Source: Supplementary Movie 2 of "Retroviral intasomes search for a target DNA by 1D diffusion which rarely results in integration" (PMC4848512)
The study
The authors use purified components, without cells, and single molecule imaging to study how the prototype foamy virus (PFV) intasome, a complex of integrase and viral DNA ends, finds and acts on a target DNA.

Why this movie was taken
It is one example from long recordings of wild-type intasomes on linear DNA, made to look for integration events. A 24 kb lambda-based DNA is stretched by flow and attached by biotin at both ends to a passivated quartz surface; Cy3-labelled intasomes are added, the flow is stopped and the field is imaged by prism-type TIRF. Green: Cy3 on the viral DNA of the intasome. Red: target DNA, a static Sytox orange image taken after tracking and overlaid on the movie. Yellow line: track of the particle (DiaTrack software). Single panel; x is along the DNA, y across it. 139 frames, 500 ms apart, played in real time; clock 0 to 69 s. Scale bar 2 µm.

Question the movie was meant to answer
How does a single intasome move in x and y relative to the target DNA, and does its motion change over time?

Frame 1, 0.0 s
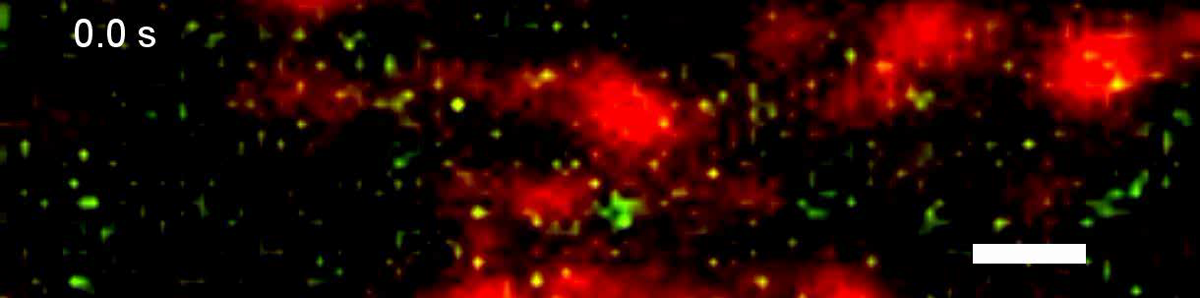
The PFV intasome is a tetramer of integrase holding two viral DNA ends, the nucleoprotein machine that inserts a retroviral genome into host DNA. From other work, its integrase joins both ends to opposite target strands, 4 bp apart, bending the target sharply as it does so. With short viral ends like these, a complete reaction should cut the target, though the intasome can hold the pieces together. Before that it must find a usable site among thousands of base pairs, by colliding from solution, hopping, or sliding along the duplex. Here purified intasomes meet naked DNA tethered at both ends, with flow stopped, so thermal motion should drive the search. A DNA-bound intasome should range along x while staying confined in y; one that commits to a site, or sticks to the surface, should stop travelling.

At 0 s no search can be read yet, and no track has been drawn. Sytox marks target DNA as uneven patches, but that image was taken afterwards, so it shows where the DNA lay, not its present fluctuations. Cy3 forms a compact cluster beside one DNA patch, possibly an intasome on the DNA, among many smaller specks that may be noise, free intasomes or surface-stuck ones. Only movement will separate these.

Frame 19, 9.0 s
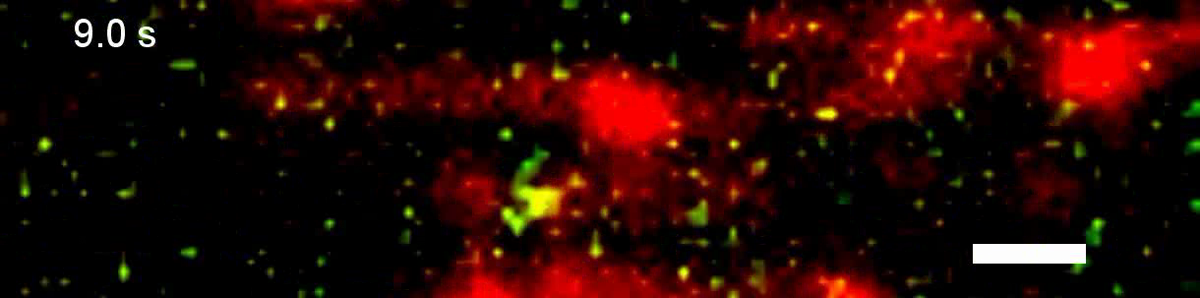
The intasome appears to be searching by one-dimensional diffusion while staying bound to DNA. The Cy3 cluster identified provisionally at 0 s wavers back and forth: it hardly shifts over the first 1.5 s, moves about 0.3 µm one way by 2–2.5 s, then returns and passes its starting point by 3.5 s. It lingers with further reversals until 6.5 s, and reaches the neighbouring Sytox-marked stretch by 7.5 s, where it nearly pauses until 9 s. Net travel is roughly 1.5 µm along x, but only about 0.2 µm across it. That argues against surface sticking. A free complex would probably disperse in all directions far faster, so the duplex is the likely guide.

Integrase has no motor or ATP here, and the reversals are what thermal motion would produce. Sliding and short hops look alike at this resolution, and slack DNA could carry a bound intasome some of the way. Cy3 is faint or broken up at 1–1.5 s and 3–3.5 s, then nearly twice as strong from 4 s on average, perhaps because the complex lies closer to the surface or is less blurred. The brief slowdown does not show integration.

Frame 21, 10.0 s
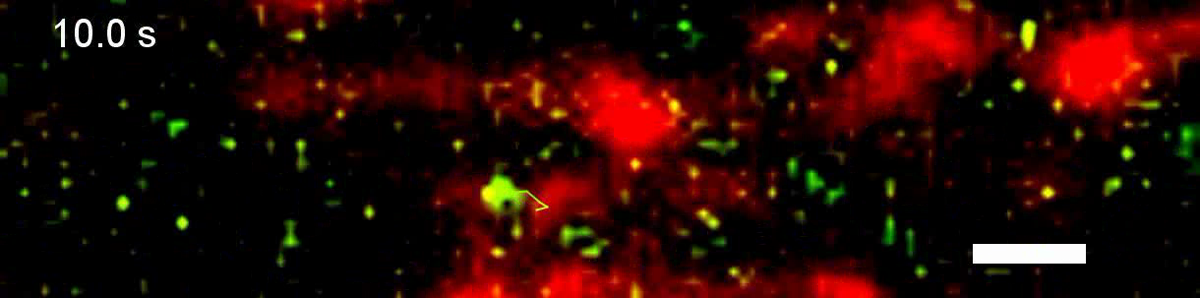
The intasome appears to be wandering along the DNA, with its motion resumed after the near pause at 9 s. The track line now visible shows a short step one way, then a doubling back. Between 9 and 10 s the Cy3 cluster shifts about 0.6 µm along x, mostly in the last half second, while its net shift in y is only about 0.1–0.2 µm. Steps of changing size and direction fit thermal diffusion guided by the duplex. A free complex this size would probably travel several micrometres in 0.5 s, so it is unlikely to be loose in solution. If it slid along the duplex, 0.6 µm would mean passing well over a kilobase.

One slanting step, about 0.3 µm in y, could be tethered DNA fluctuating or position error in this noisy signal.

The track covers only the last few positions. A Cy3 cluster can nevertheless be followed along the same line through most earlier frames, in steps of about 0.6 µm or less, so the drift before 8.5 s is probably the same complex. The weak links are the moments when its signal broke up, at 1–1.5 and 3–3.5 s.

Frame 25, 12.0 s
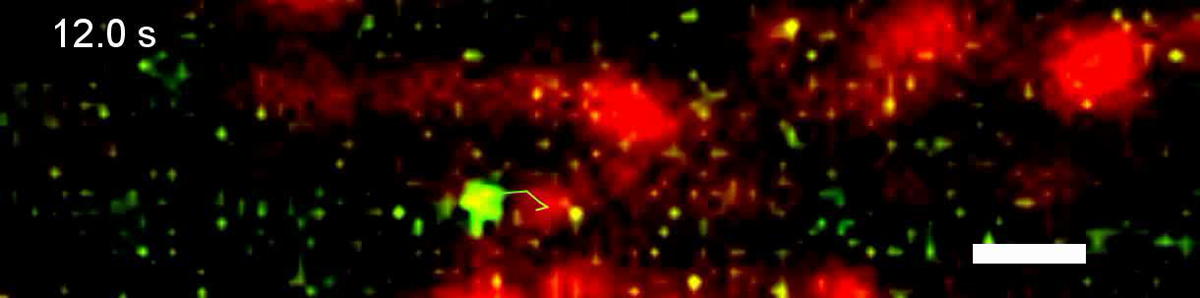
The intasome appears to have stopped travelling along the DNA, the clearest change in its motion so far. It takes one more step of roughly 0.3 µm along x by 10.5 s, when its Cy3 is faint and broken up, probably because it moved during the exposure or lay higher in the evanescent field. From then to 12 s the Cy3 cluster stays within about 0.1 µm in x, and the track gains no visible length. Any drift in y is only 0.1–0.2 µm, no more than the changing cluster outline could produce. By 11.5–12 s Cy3 forms a fuller, rounded cluster, at least one and a half times as strong as during the search. A held complex that no longer smears its light could look like this, and so could one drawn closer to the surface.

A sliding intasome would probably have covered more ground in 1.5 s. Integrase may have engaged a site it can bend, perhaps joining the viral ends there, but strand transfer itself is invisible here. A transient pause or sticking to the surface could look the same, so how long the arrest lasts, and whether y fluctuations change, matters next.

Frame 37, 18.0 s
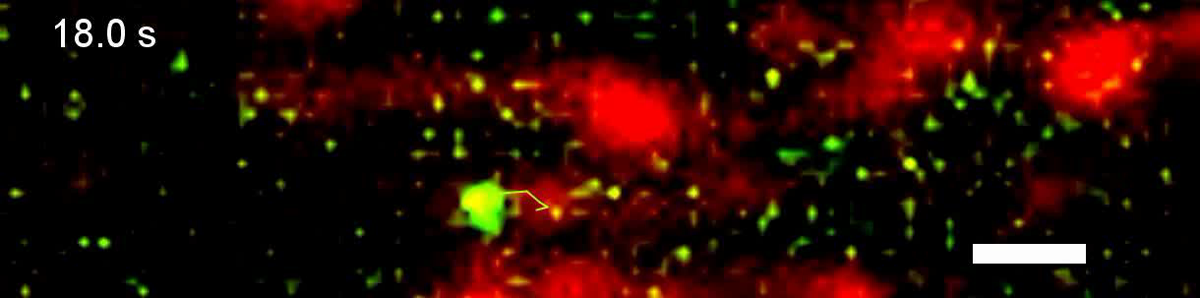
The intasome remains arrested, so the stop first seen near 10.5 s has now lasted about 7.5 s. Its Cy3 centre stays within roughly 0.1 µm along x, and the track gains no visible length. Had it kept diffusing as it did before the stop, it would probably have strayed about a micrometre by now, so a chance lull is less likely. Integrase is probably held at one place by a tight contact, perhaps with bent target in its active sites, or after strand transfer. Sticking to the quartz is still possible.

Around 17 s the Cy3 stretches across the DNA axis, then is compact again at 18 s. That could be tethered DNA swinging with its bound intasome, but a single excursion in a noisy signal cannot rule out a surface anchor.

A second Cy3 signal, larger than the arrested cluster, appears about 11 µm away beside a distant DNA patch at 12.5 s, stays for about 2 s and is gone by 15 s. It may be another intasome or an aggregate that held briefly and then dissociated. It lies at the edge of the field, so it may also have left view; bleaching is less likely for so strong a signal.

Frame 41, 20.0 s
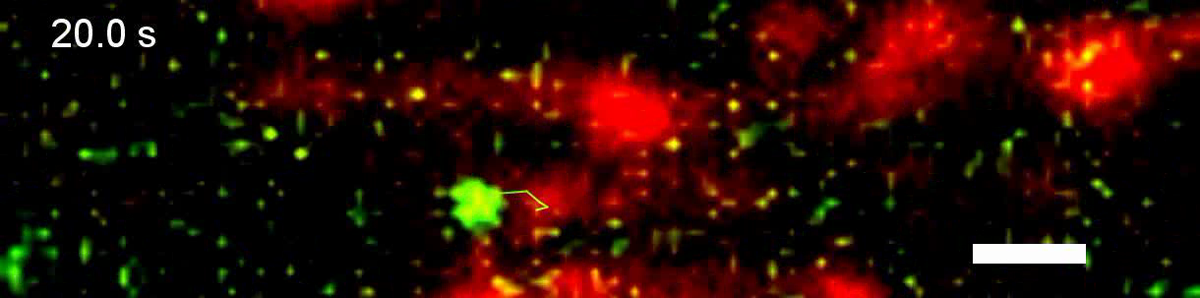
The intasome remains arrested, now for about 9.5 s, with no sign that it has gone back to searching. Its Cy3 centre wanders by only about 0.1 µm in x and in y from 18 to 20 s, no more than its changing outline could produce, and the track gains no visible length. The cross-axis stretch seen near 17 s does not clearly recur, so it gives little support for a swinging DNA tether.

The steady, compact Cy3 shows that the labelled viral DNA stays in place, without dissociating or bleaching. A lasting hold on bent target DNA, before or after strand transfer, remains plausible. If integrase has already joined the viral ends, the complex could still be bridging the cut target, since the Sytox image is static and cannot show a break as it happens. Equally small motion in both directions also fits an intasome stuck to the quartz.

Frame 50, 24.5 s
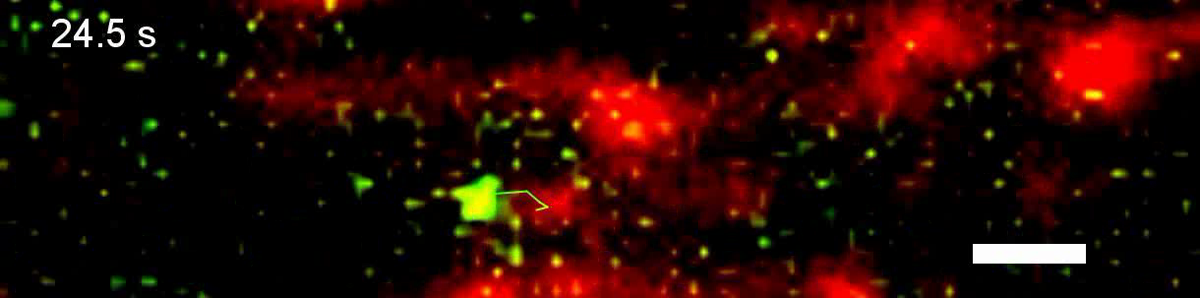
The intasome is still arrested, now for about 14 s, and shows no sign of resuming its search. Its Cy3 centre stays within roughly 0.1 µm in both x and y from 20 to 24.5 s. The cluster's outline changes from frame to frame, with a brief sideways extension at 23 s, but these changes do not persist and are best read as noise in the signal rather than movement of the complex.

The stop has now outlasted the tracked wandering before it several times over, so a loosely bound complex briefly pausing is a weaker explanation. On other targets, PFV contacts that cannot complete the reaction lasted only about 3–7 s each, whereas the product complex after strand transfer is extremely long-lived (PMC6802197). Those contacts were measured on supercoiled DNA, so the comparison is indirect, but it leans toward a completed reaction if the intasome is held by DNA. If integrase has joined both viral ends, it is probably still bridging the cut target, because the Cy3-labelled ends have not drifted away. Attachment to the quartz remains possible, since y motion has not grown either.

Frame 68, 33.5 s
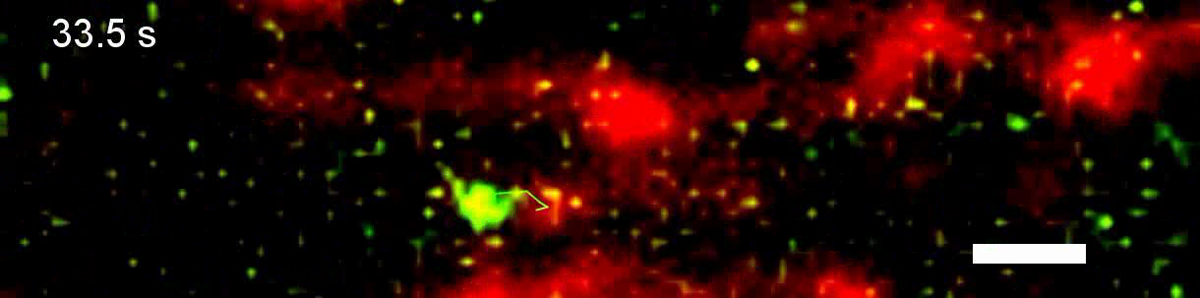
The intasome is still arrested, now for about 23 s, and nothing suggests that it has resumed its search. Its Cy3 centre stays within roughly 0.1 µm in x and y from 24.5 to 33.5 s, while extensions of the signal at 26, 32 and 33.5 s change direction each time, so they are probably noise rather than DNA swinging. The Cy3 stays strong throughout, so the viral ends have neither left nor fully bleached.

Integrase is probably still clamped on one site, but capture before strand transfer and a stable product complex would look alike. If the target has been cut, the complex has not visibly let its Cy3-labelled ends separate and recoil with the two DNA arms. The arrest site lies on the dim end of a Sytox streak about 6 µm long, roughly 1 µm in from that end and beside a brighter patch. That puts it near a probable tether. The image came later, and the streak still runs past the site on both sides, which fits DNA that is intact or held together by the intasome better than two released arms. Neighbouring DNAs overlap here, so attachment to the quartz stays open.

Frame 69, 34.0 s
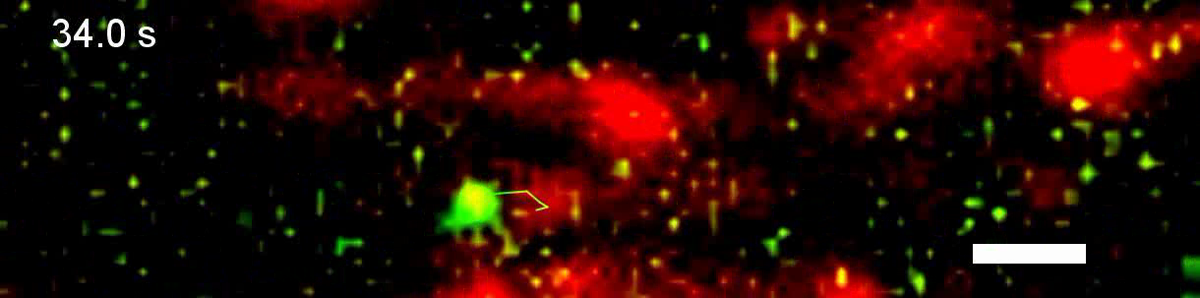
The intasome remains arrested, about 23.5 s after it stopped, and this half second gives no sign of release or renewed searching. Its Cy3 centre shifts by only about 0.1 µm along x and less in y, within its earlier jitter, and the track gains no visible length. The signal's thin extensions point in different directions from those at 33.5 s, so they are probably noise rather than DNA arms or viral ends coming loose.

"Arrested" has a limit here: 0.1 µm of stretched duplex is roughly 300 bp, so integrase could still shuffle locally without being detected. Such a long hold nevertheless fits a tight contact on one site better than free sliding. Capture before strand transfer, a stable product complex and attachment to the quartz all remain possible. The slight change in the neighbouring Sytox patch cannot be DNA movement, because that image is static.

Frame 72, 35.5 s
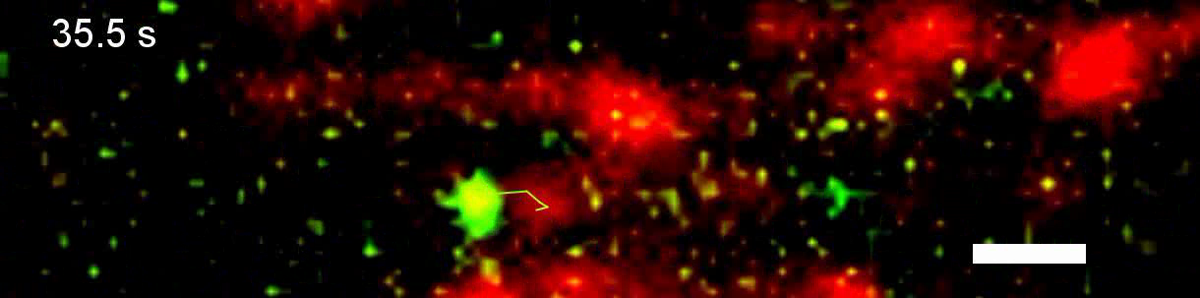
The intasome remains arrested, now about 25 s after it stopped, and these 1.5 s bring no return to searching. Its Cy3 centre stays within about 0.1 µm in x and y, and the track gains no visible length. Its outline shrinks to a compact spot at 35 s, then broadens across the DNA axis by 35.5 s without the centre moving away, so this is probably signal noise rather than a swinging tether or departing viral ends.

A small Cy3 patch appears at 35 s near the start of the drawn track, roughly 1.2 µm from the arrested complex, and is gone half a second later. It could be another intasome briefly touching the DNA, but similar specks flicker across the field, so it is not evidence of a second binding event or of the first complex splitting. Capture on a site, a stable strand-transfer product and attachment to the quartz all remain possible.

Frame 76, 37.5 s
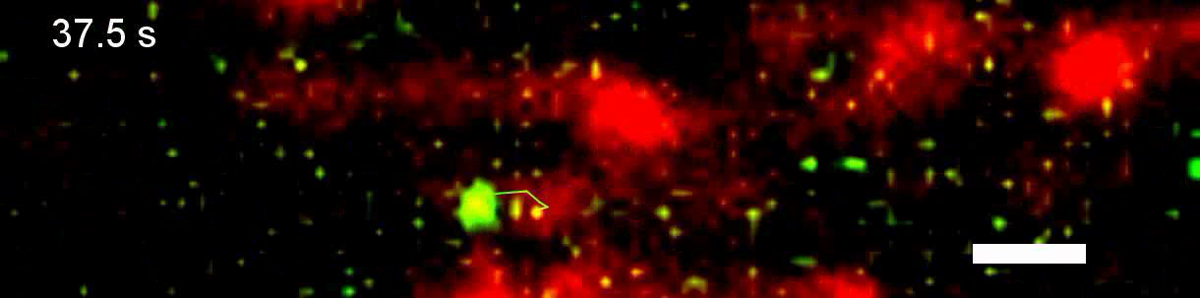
The intasome remains arrested, now about 27 s after it stopped, with no sign of release or renewed searching. Its Cy3 centre stays within about 0.1 µm in x and y and the track gains no visible length, so integrase still appears held at one place. The Cy3 outline is smaller at 37.5 s than at 35.5 s, but it was similarly compact at 35 s. This is therefore not evidence that one viral end has left or that a dye has bleached.

About 6 µm along x, a weaker Cy3 patch is strongest at 35.5 s, fades at 36 s and has broken up by 37 s. The same spot also lit up at 4.5–5, 12.5, 26.5 and 28.5 s, so this is unlikely to be a single chance touch. It lies about 1 µm beyond the end of the Sytox streak, not on visible DNA. A labelled molecule held at the surface and blinking, or repeated short visits to a sticky spot, would explain it better than an intasome searching the same duplex. Site capture, a strand-transfer product and quartz attachment remain unresolved for the held complex.

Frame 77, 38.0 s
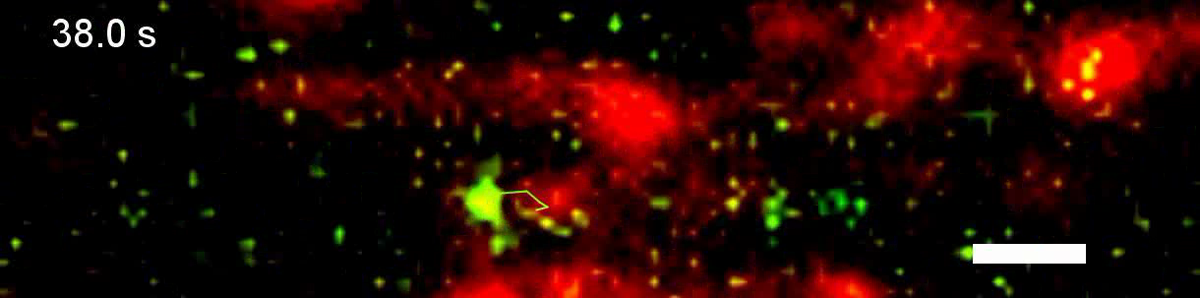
The intasome remains arrested, about 27.5 s after it stopped, and this half second gives no sign of release or renewed searching. Its Cy3 centre shifts by only about 0.1 µm in x and y, within its earlier jitter, and the track gains no visible length. The Cy3 outline grows ragged, with arms across the DNA axis, but the bright core stays put, so this is probably noise rather than viral ends separating or a tether swinging.

Roughly 5–6 µm along x, the two specks seen at 37.5 s are gone, and broken, dimmer patches appear near the arrested complex's own line. One lies at the spot that has lit up repeatedly since early in the movie, so it is probably the same intermittent surface or binding signal; the other, about 1 µm nearer, is new and may be a passing particle or noise. Nothing links them as one moving intasome. Site capture, a stable strand-transfer product and quartz attachment all remain possible.

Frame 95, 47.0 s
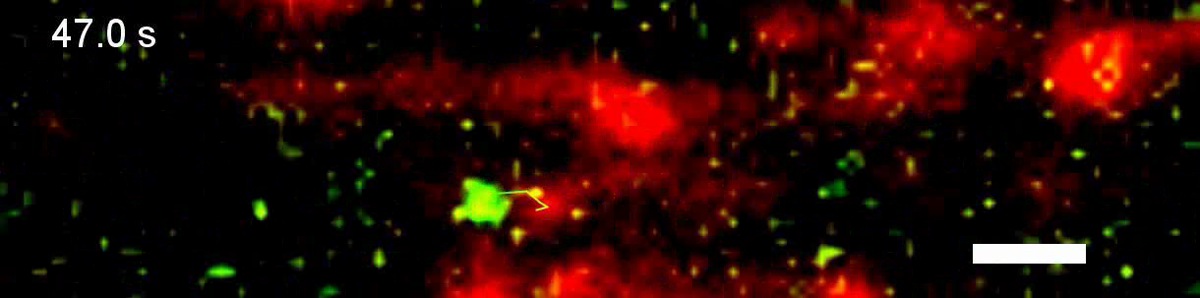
The intasome remains arrested, now about 36.5 s after it stopped, with no sign of release or renewed searching. Its Cy3 centre strays only about 0.1–0.2 µm in x and y, with no lasting drift, and the track gains no visible length. The persistent signal means labelled viral DNA has not left, as expected for a tightly held target complex or a stable strand-transfer product.

From 41.5 to 42.5 s another Cy3 particle seems to pass close by. A broad patch lies over the neighbouring Sytox streak about 2.5 µm from the held complex at 41.5 s, moves nearer by 42 s, then lies on the earlier search path about 1 µm away at 42.5 s and is gone from there by 43 s. If it is one particle, it crosses more than a micrometre in y, so it was not sliding on the held complex's duplex, and it lingered far longer in view than a single free intasome should. A large, slow aggregate or hopping between neighbouring DNAs could explain this. The original cluster stays put, so its splitting or sliding away is unlikely. Quartz attachment remains open, and strand transfer is still unproven.

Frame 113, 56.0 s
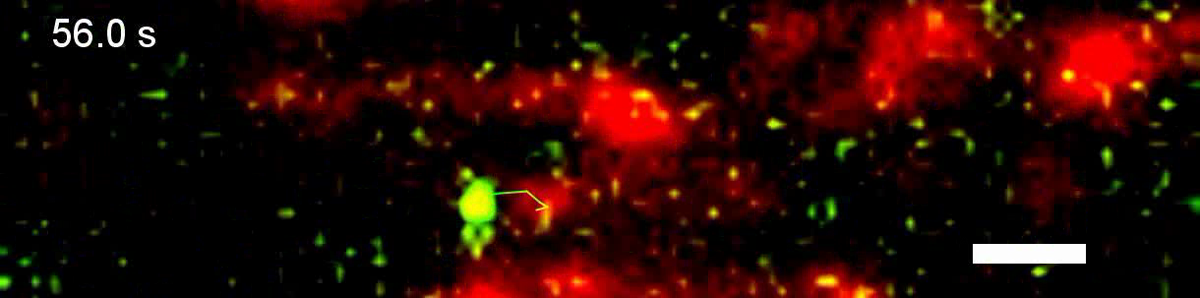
The intasome remains arrested, now about 45.5 s after it stopped, and shows no sign of resuming its search. Its Cy3 centre stays within roughly 0.1 µm in x and y from 47 to 56 s, with no slow drift, and the track gains no visible length. Integrase is therefore still probably locked in one tight contact, either gripping bent target DNA or holding a stable strand-transfer product.

At 52 s a strong Cy3 signal shows for one frame at the edge of the field, about 6 µm away, probably a free intasome or aggregate passing. The held cluster looks ragged at 54.5 s, with a separate patch about 1 µm away across the DNA axis, but its total Cy3 stays within the usual range. By 56 s the core is compact and the patch is gone, so this is probably noise, not viral ends leaving or a dye bleaching. The complex still shows no larger swings in y than in x. DNA held near a tether or under tension could damp such swings, but so would attachment to the quartz, which remains possible.

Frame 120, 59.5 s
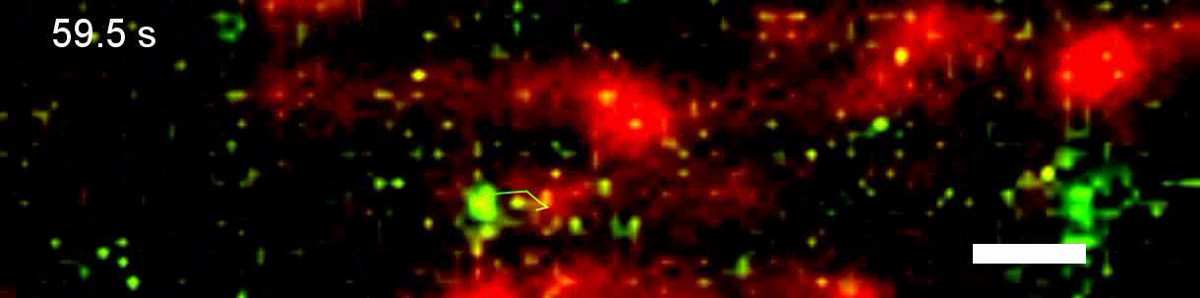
The intasome remains arrested, now about 49 s after it stopped, and shows no sign of renewed searching. Its Cy3 centre stays within roughly 0.1 µm in x and y while its outline spreads at 57 s, tightens at 58.5 s and is smaller at 59.5 s, a flicker seen before and not evidence of lost viral DNA. Integrase is still probably held in one tight contact, though quartz attachment remains open.

At 59.5 s a much larger, diffuse Cy3 signal appears roughly 10.5 µm along x, beside a faint Sytox patch, with nothing comparable there at 59 s. It is too broad and bright for the usual specks, so another intasome, or an aggregate of several, has probably come from solution into the evanescent field and blurred by moving. A 24 kb duplex is only about 8 µm long, so this particle cannot share the held complex's DNA molecule. One frame cannot show whether it has bound.

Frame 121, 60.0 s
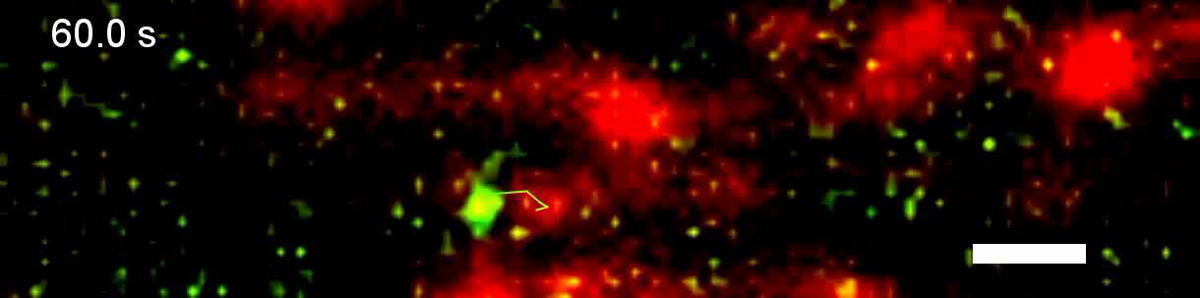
The visiting Cy3 particle has gone while the first intasome stays arrested, now about 49.5 s after it stopped. The broad signal seen roughly 10.5 µm away at 59.5 s has no counterpart half a second later, leaving only specks of the usual size. A freely diffusing complex could leave the thin evanescent field that fast, so this was probably an intasome or small aggregate passing near the surface without a lasting hold on DNA or quartz. Bleaching is less likely, because several dyes would have had to fail together, though a noise burst is possible. That one particle did not stick is only weak evidence against the held complex being stuck to the quartz.

The held intasome's Cy3 centre moves by 0.1 µm or less. A faint extension across the DNA axis resembles earlier flicker, so it does not show viral ends separating. Site capture and a stable strand-transfer product still look alike.

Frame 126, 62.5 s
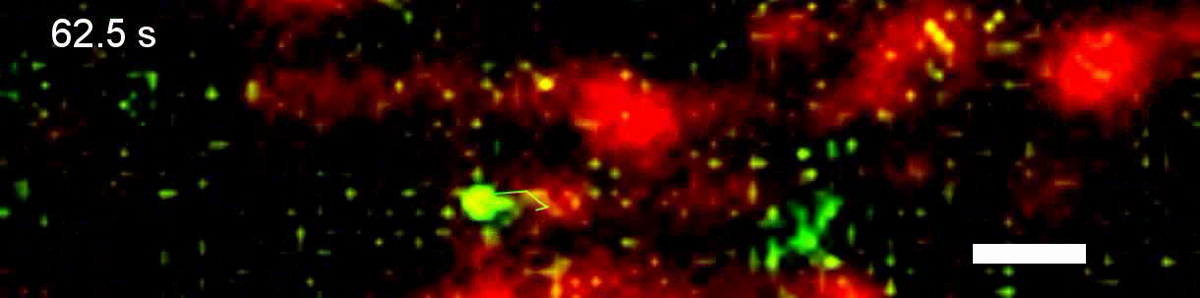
The intasome remains arrested, now about 52 s after it stopped, while other Cy3-labelled material seems to pass close to it without displacing it. Its Cy3 centre stays within about 0.1 µm in x and y, and the track gains no visible length, so integrase still appears held in one tight contact.

At 62 s a broken Cy3 signal spreads over the earlier search path, 1–1.5 µm away along x and slanting across y, then is gone. At 62.5 s a larger branched signal appears nearly 6 µm along x, between Sytox patches. Each lasts one frame, and the slanting spread does not look like motion confined to a duplex. These are probably free intasomes or aggregates blurred while crossing the evanescent field. A free particle could cover the distance between them in 0.5 s, but nothing shows they are the same one. The held cluster keeps its signal throughout, so neither is likely to be its viral DNA leaving. Strand transfer and quartz attachment remain unresolved.

